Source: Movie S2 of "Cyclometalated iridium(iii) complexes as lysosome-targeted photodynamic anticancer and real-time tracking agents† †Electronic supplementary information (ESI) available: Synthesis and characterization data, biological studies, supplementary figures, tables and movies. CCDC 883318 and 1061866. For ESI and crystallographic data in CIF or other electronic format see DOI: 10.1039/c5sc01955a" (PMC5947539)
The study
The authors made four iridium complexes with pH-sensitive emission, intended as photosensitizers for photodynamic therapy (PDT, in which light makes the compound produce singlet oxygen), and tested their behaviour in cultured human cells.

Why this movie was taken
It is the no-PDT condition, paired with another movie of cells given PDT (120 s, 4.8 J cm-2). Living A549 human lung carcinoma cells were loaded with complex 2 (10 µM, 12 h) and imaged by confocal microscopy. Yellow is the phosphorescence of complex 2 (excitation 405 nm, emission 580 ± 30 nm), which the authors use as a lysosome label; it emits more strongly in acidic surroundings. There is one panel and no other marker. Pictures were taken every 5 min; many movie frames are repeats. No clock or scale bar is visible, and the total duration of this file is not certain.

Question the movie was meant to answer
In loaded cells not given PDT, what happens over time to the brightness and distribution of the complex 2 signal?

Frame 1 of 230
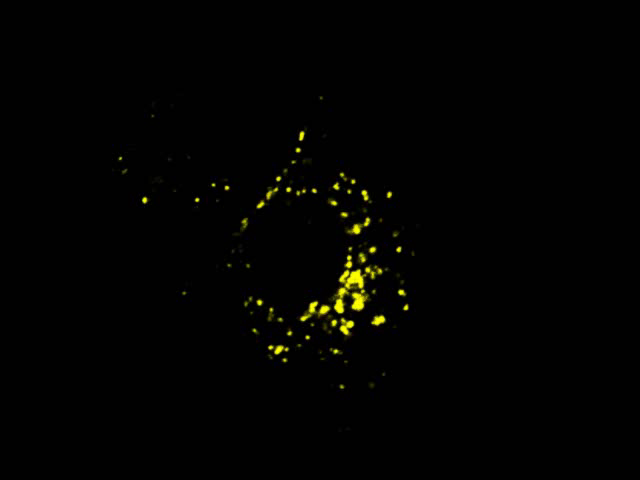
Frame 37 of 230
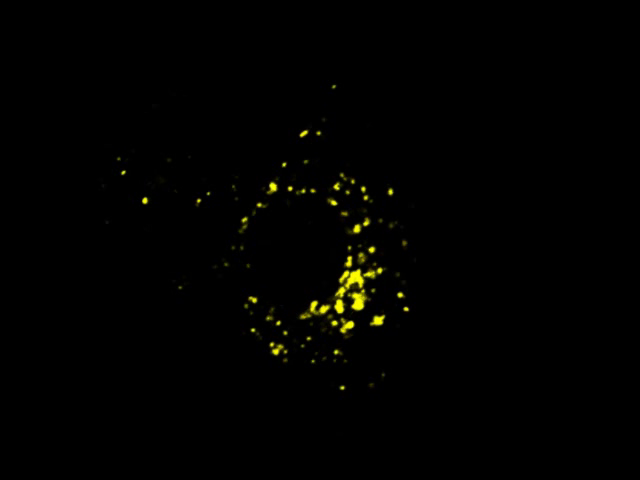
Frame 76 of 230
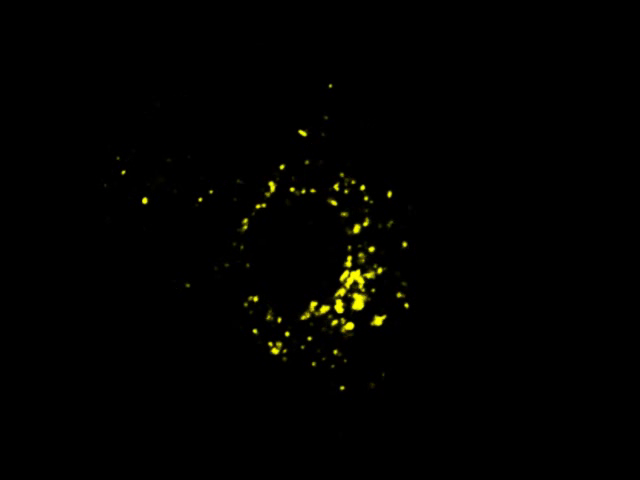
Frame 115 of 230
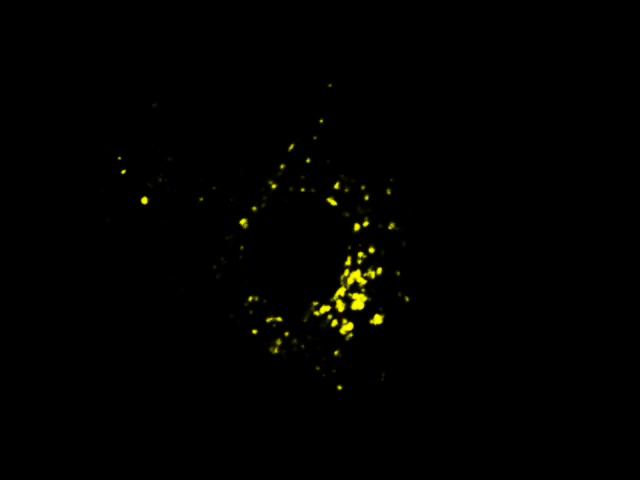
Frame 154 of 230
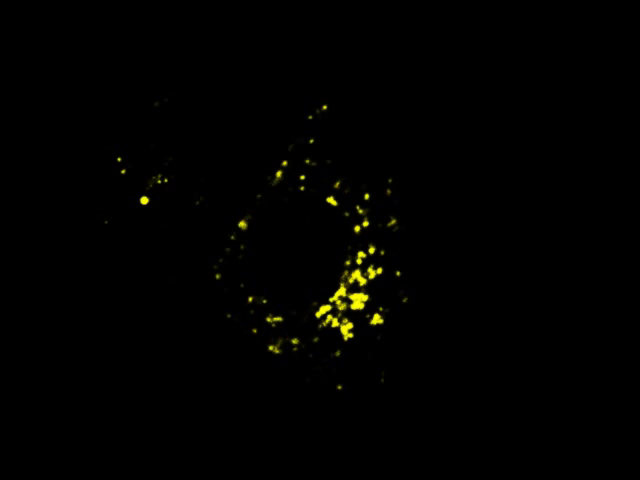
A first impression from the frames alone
One lysosome in the neighbour grows steadily in place while most outlying lysosomes lose signal. Seen: the large punctum stays at one site and becomes larger and rounder at successive distinct pictures; my earlier measurement gave almost three times its starting bright area. Over the same period two small puncta farther out in that cell and many outlying puncta in the main cell dim. Known: trapped weak bases can swell lysosomes osmotically, and lysosomes also grow by fusion. Inference: it may be a sink that gains membrane or complex, which uniform bleaching or a cell-wide pH rise would not produce. Slow focal drift, or brightening of a saturated spot that looks like enlargement, is a serious alternative.

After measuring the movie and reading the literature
One lysosome spot widens in an untreated neighbour
In one untreated cell, one stationary bright lysosome spot (1 of 16 spots that could be followed) steadily roughly doubles in width, but with a single optical plane and no membrane marker, true growth cannot be told from a slow focus change.

What cannot be settled comes first: this file has one optical plane, no membrane marker and no unexposed field, so true growth of a lysosome cannot be separated from a slow focus change. The claim kept is narrow: 1 of 16 puncta that could be followed, in 1 cell of 1 movie.

The movie is the no-PDT control. An A549 cell full of complex 2-bright lysosomes lies beside a sparsely labelled neighbour, which bright field in Fig. 10B shows to be a separate cell. The file has 13 slots but only 10 distinct pictures, one repeat being out of order. In those ten, the neighbour's large punctum stays within 1 px while its bright area rises from 21 to 61 px and it rounds up. No other tracked object is both compact and monotonic.

Its peak is clipped throughout, so I tested whether brightening could mimic growth. The area between two grey levels, constant for a fixed blur, rises from 27 to 48 px; a clipped-disc fit doubles in radius without a rise in amplitude. Brightening combined with extra blur fits almost as well.

The contrast drawn by the first reader is weaker. Of 11 sites in the neighbour, 4 end higher and 6 lower; far puncta brighten or fluctuate before fading late. In the field, 7 of 16 tracked objects grow and 6 of 16 shrink, most growers being lobed or merged. A cluster beside the spot comes up from almost nothing. This is mixed gain and loss, not one winner among losers.

Focus was tested as far as possible. The same small puncta followed from picture to picture keep their blur within about 0.05 px per step, and puncta appear and vanish at every step, without a jump. Against my reading, blur rises by 0.11 px at the last step, and the coordinated switching near the spot is what a slow shift would give. I put enlargement at 45% and focus or cell-height change at 35%.

Movie S1 does not repeat it: 0 of 8 tracked objects grew, but after PDT.

Fig. 10B shows the change without comment; text and supplement do not measure it. Nearest opened paper: lysosome coalescence under PIKfyve inhibition. What is left as new is one lysosome, cause unknown. Interest is low; a z-stack with LAMP1 and unexposed fields would decide.

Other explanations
1. Slow change of focal plane or cell height (about 35%). For: while the spot widens fastest, a cluster 20-25 px away appears (230 to 9,776 units) and a punctum to the right falls (3,161 to about 400); main-cell signal nearest the nucleus falls from 71k to 20k and in the outer ring from 78k to 50k; blur rises by 0.11 px at the last step. Against: no step with a burst of appearing and vanishing puncta; small-puncta blur otherwise flat (unpaired median 1.40 to 1.49); the spot is compact and sharp-edged from the start. The argument that a sub-micrometre body would mainly brighten, not widen, depends on the Fig. 10 scale bar (my estimate about 0.07 µm/px), which may be wrong.

2. Brightening of a clipped spot with little size change (about 15%). For: the peak is clipped throughout and clipping spreads (6 to 24 px); brightness plus blur fits nearly as well. Against: the 30-200 edge area rises 1.8-fold; the fixed-size fit fails late.

3. Unresolved arrival of other lysosomes above or below (about 5%). For: merging or lobes are seen in several main-cell objects. Against: growth is smooth.

Uniform bleaching, cell-wide pH change or gain change alone: rejected, since sites in the same cell move in opposite directions in one picture.

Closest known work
Nearest opened: PMC8610251 (passages). Lysosomes enlarge while their number falls, by coalescence, under PIKfyve inhibition, quantified from z-stacks; laser exposure and ROS prevent that enlargement. Same: larger, fewer lysosomes within about an hour. Differs: drug-induced and population-level; light acts the opposite way. Left as new: only that one lysosome in an iridium-loaded A549 cell widens in place, n=1.
PMC5947539 (source; opened): same pictures, growth not mentioned.
PMC6428141 (opened, passages): related pH-sensitive lysosomal Ir complexes in A549 raise lysosomal pH and give cargo-filled vacuoles by TEM at 24 h. Differs: endpoint, other ligands, no single-lysosome growth.
PMC4614855 (opened, passages): the fluorescent cationic drug quinacrine is trapped in acidic granules, with later autophagic vacuoles. Differs: drug, cells, no single-organelle time course.
PMC7290590 (abstract only, not opened): weak bases insert into lysosomal membranes; a lead only.

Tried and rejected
Lateral drift (0.2 px or less per step). Repeated frames as the source: with repeats removed, growth stays monotonic. Brightening at fixed size. Uniform gain, bleaching or pH change. One sudden focal jump: appearing and vanishing puncta are spread over all steps; slow focus change is not rejected. Visible fusion into the spot: none seen. A red channel free of clipping: it clips too, 1 to 19 px above 245. Two scripts failed on a bad start coordinate and were rerun (rerun as 15). Searches found no report of single-lysosome growth with such a complex.

